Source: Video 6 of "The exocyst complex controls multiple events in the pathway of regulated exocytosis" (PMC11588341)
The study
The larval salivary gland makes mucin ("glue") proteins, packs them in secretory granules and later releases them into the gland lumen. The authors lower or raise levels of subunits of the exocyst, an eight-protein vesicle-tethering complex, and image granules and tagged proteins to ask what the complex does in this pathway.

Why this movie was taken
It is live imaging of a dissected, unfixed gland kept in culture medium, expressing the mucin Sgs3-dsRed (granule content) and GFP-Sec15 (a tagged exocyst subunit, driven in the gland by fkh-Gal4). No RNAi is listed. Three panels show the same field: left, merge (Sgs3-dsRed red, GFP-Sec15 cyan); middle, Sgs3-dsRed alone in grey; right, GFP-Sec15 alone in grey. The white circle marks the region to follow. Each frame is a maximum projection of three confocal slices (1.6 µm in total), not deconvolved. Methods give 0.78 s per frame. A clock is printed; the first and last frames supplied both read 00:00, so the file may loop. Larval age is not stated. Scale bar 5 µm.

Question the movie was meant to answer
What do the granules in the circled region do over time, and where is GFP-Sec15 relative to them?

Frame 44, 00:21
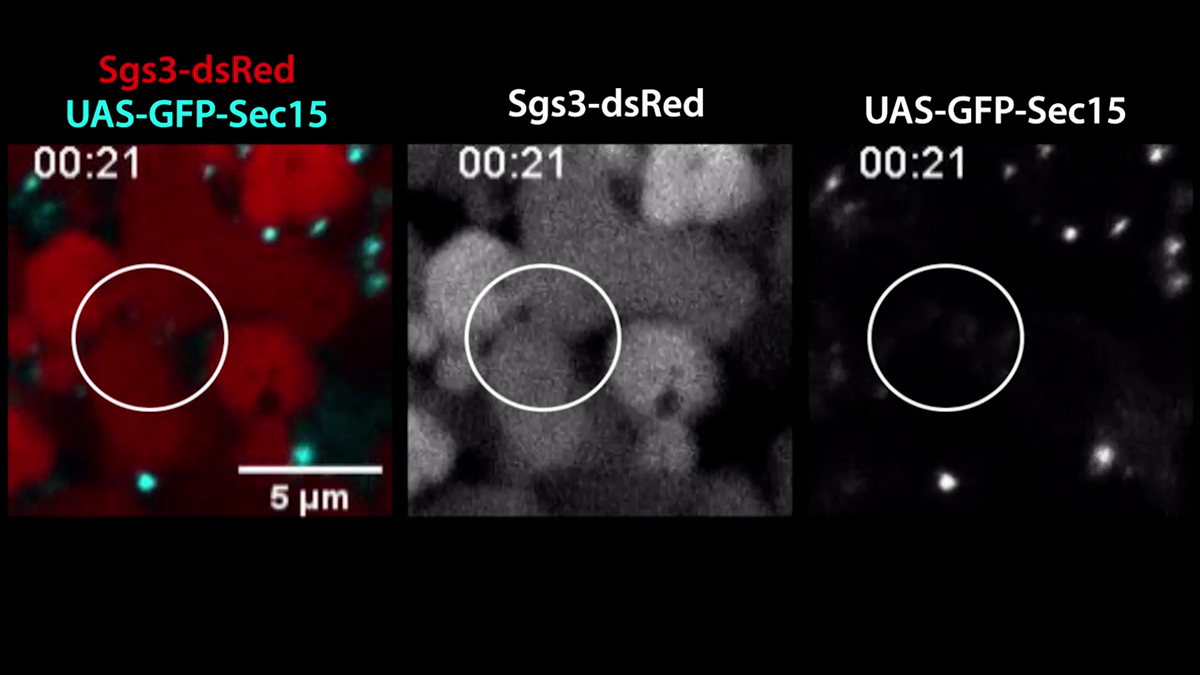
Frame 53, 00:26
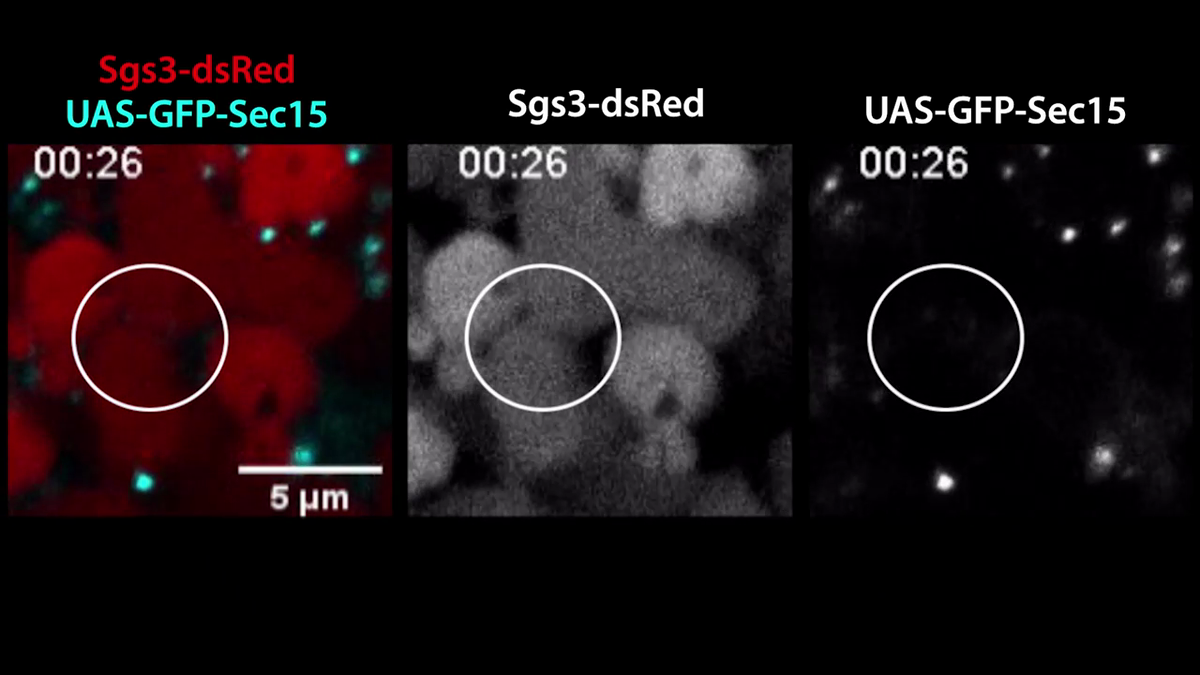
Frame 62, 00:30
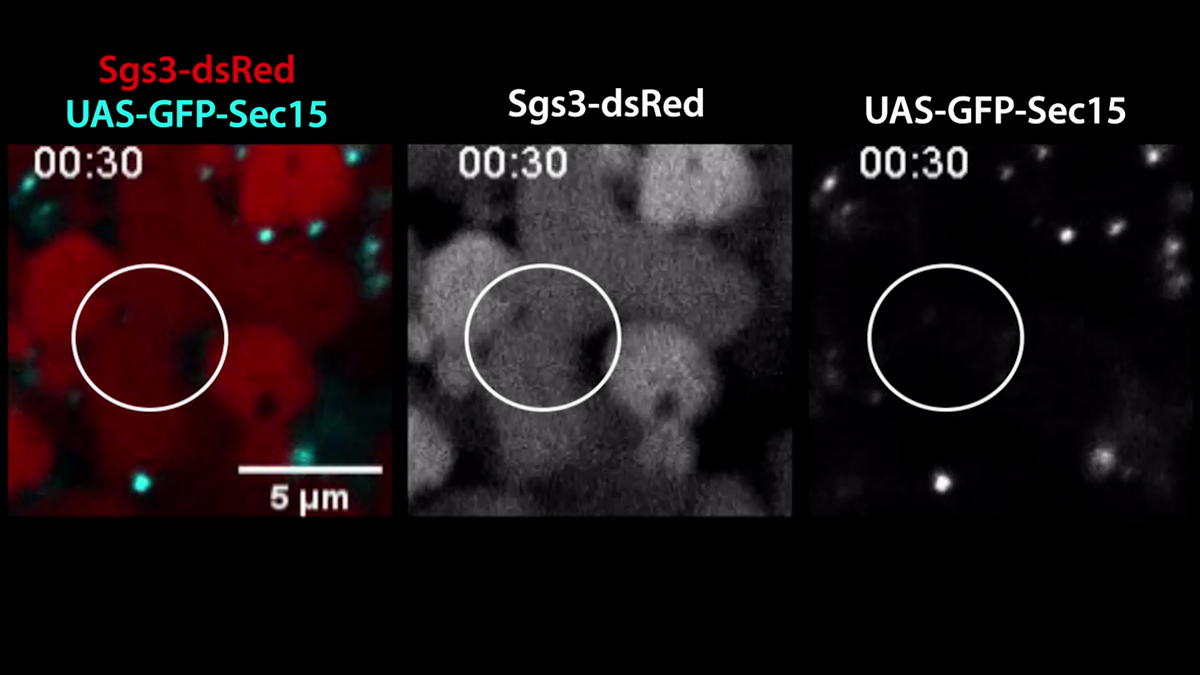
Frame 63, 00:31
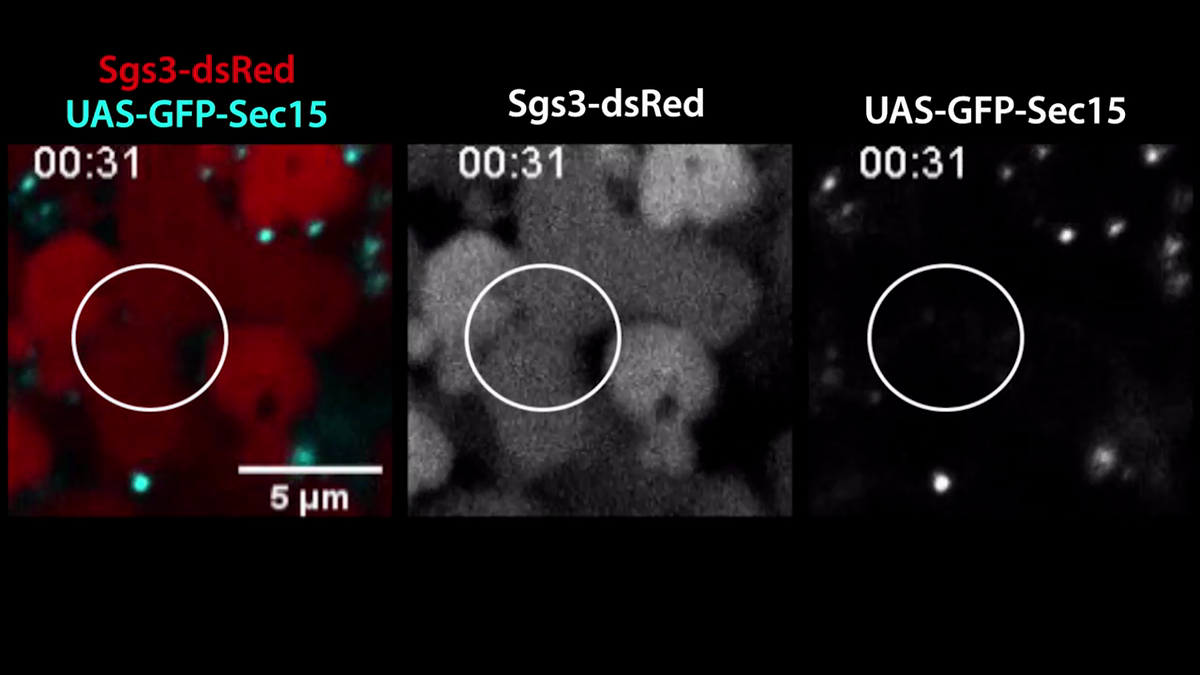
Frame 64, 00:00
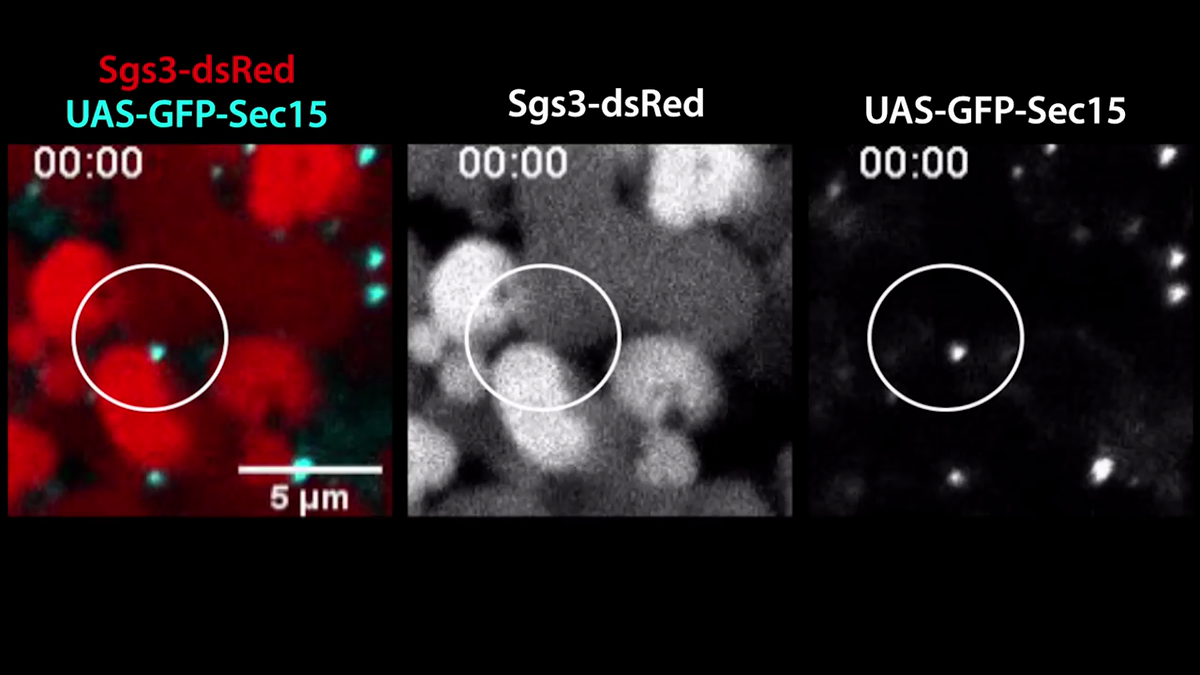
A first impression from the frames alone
The Sec15 punctum becomes a faint ring that widens over about ten seconds instead of simply disappearing. Seen: the bright spot gives way at 00:18 to a faint patch, then a ring about 0.6 µm across, widening to about 1.0–1.2 µm by 00:27–00:29 while fading. Inference: some Sec15 may ride on the rim of the opening, so the ring would report the edge of a growing pore. It could also mark exocyst excluded from the flattened contact and held at its periphery. Established: exocyst is viewed mainly as a tether that acts before SNARE-driven fusion, so a rim-associated population after content mixing is not an obvious prediction. The signal is near background and could be partly noise or soluble GFP around the seam.

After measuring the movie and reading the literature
Tethering protein spot opens into a widening ring
In one filmed merger of two glue granules in a fly salivary gland cell, the spot of the tethering protein Sec15 between them did not simply vanish: within about a second it spread, and most of it was lost while the remainder formed a faint, lopsided ring that widened from about 0.5 to 1.1 micrometres across over roughly ten seconds; whether this ring is the edge of the opening is untested.

This rests on one fusion event. No membrane marker, soluble-GFP control or depth-resolved view exists to test what the ring is, and the only other filmed fusion, Video 7, shows no ring.

Two glue granules of different brightness touch, with one bright spot of GFP-Sec15 between them. For about 17 s it is a diffraction-limited point (sigma 0.18-0.19 µm). Then their dsRed content evens out: the bright granule dims at frame 35, and mixing is largely done by frame 38. At frame 35 Sec15 is still a single, dimmer point, so content starts to pass before the spot breaks up.

At frame 38 the spot is a broad patch, and after that a ring. Radius rises from 0.24 µm (frames 39/41) to 0.53 µm (56-59), and the ring model increasingly beats a plain blob. A narrower window gives the same growth, but there frames 39 and 45/47 do not favour a ring, late widths are below those of a point, and the ring is lopsided. Dim spots planted in the late frames gave such radii in 0-3% of cases. Of 250 background sites, 14 passed the loose criteria, none at a similar radius. The clip's three loops are copies. The first reader's description holds for frames 39-59 overall, not for 62.

Signal at the site falls to about 15% while four other foci keep 57-114%. Most Sec15 therefore leaves, thins out or exits the slices, and a minority forms the ring.

The best guess, about 40%, is that this minority rides the rim of the opening. Timing, steady growth, a hollow centre and no late dsRed dip fit. Against it, the granules abut side by side, so a rim should look edge-on unless the contact is tilted; dsRed is slightly low at the ring's centre in frames 41-44; and the pore could not be measured. A dispersing patch or a wedge of cytosol remains possible.

In Video 7 the Sec15 spot splits in two as granule content drops, but across the seam, and foci there rearrange before fusion as well. That supports break-up at fusion, weakly, and not a rim.

The paper uses Video 6 only to place Sec15 at the fusion point and prints only its first and last times; Fig. 9G shows dots beside a fused granule's opening in fixed tissue. Nearest opened work: mammalian exocyst subunits leave about 1.3 s after fusion, a yeast exocyst ring is proposed, and MIM stays on the pore in this gland. A filmed, widening, micrometre-scale Sec15 ring was not found.

Decisive test: many events with a membrane marker, endogenous Sec15 and soluble GFP, in fast three-dimensional imaging.

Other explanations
1. Sec15 island breaking up and dispersing as an outward front or patches on the fused membrane, not tied to the pore, about 25%. For: most signal is lost, the ring is lopsided, Video 7's foci separate across the seam. Against: simple diffusion would not hollow the centre.
2. Cytosolic wedge around the neck, or Sec15 pushed to the edge of a flattened contact (the first reader's second option), about 15%. For: nearby cytosol is brighter than the late ring; no soluble-GFP control. Against: no late dsRed dip at ring radius, ring dark outside on most sides, and it starts from the punctum and fades while nearby cytosol holds at 33-37.
3. A vesicle or membrane fragment about 1 µm across carrying Sec15, or movement in depth, about 10%. For: projected view; slightly low dsRed centre in frames 41-44. Against: continuous growth; neighbouring foci do not hollow at that time.
4. Noise or compression, about 7% for frames 41-59 as a whole. For: late signal is a few grey levels, late widths below a point's, frame 45/47 not ring-like in one fit. Against: the shape recurs in independent images and injected dim spots do not mimic it.

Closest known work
Nearest opened: PMC6277416 (passages). Tagged mammalian exocyst; SEC5, SEC6 and EXO70 leave at a median of about 1.3 s after fusion, SEC3 before. Same: exocyst outlasts fusion onset. Differs: diffraction-limited vesicles; no ring in the passages read.
PMC11555703 (opened): review; up to 20 yeast exocysts could form a ring around the vesicle contact (Picco et al.); mammalian exocyst seen until complete pore opening. Same: ring idea. Differs: inferred molecular-scale arrangement, not a filmed widening ring.
PMC10501449 (passages): same gland; the I-BAR protein MIM marks the fusion site before fusion and stays with the pore throughout secretion. Same: a protein that stays with a giant granule's pore. Differs: not exocyst; plasma-membrane fusion.
PMC8440521 (search abstract only): without functional exocyst, vesicles favour kiss-and-run over full fusion.
Recalled, not tested: yeast vacuole HOPS at the vertex ring and in pore opening; a 2025 report of exocyst ring assemblies in yeast; searches did not return them.
Left as new: a micrometre-scale Sec15 ring that widens for about 10 s after content mixing, in 1 granule-granule fusion.

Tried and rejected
Simple disappearance: rejected, crest off-centre in successive images. Bleaching alone: rejected, other foci keep 0.57 or more while this site falls to about 0.15. Loops as replicates: rejected, same data re-encoded. Measuring the neck in dsRed: no usable edge. Video 7 as a clean replicate: rejected, split crosses the seam and separation is not steadily rising (0.45, 0.67, 0.83, 0.78, 0.80, 0.82, 0.70 µm). Ring signal conserved: rejected, total keeps falling.

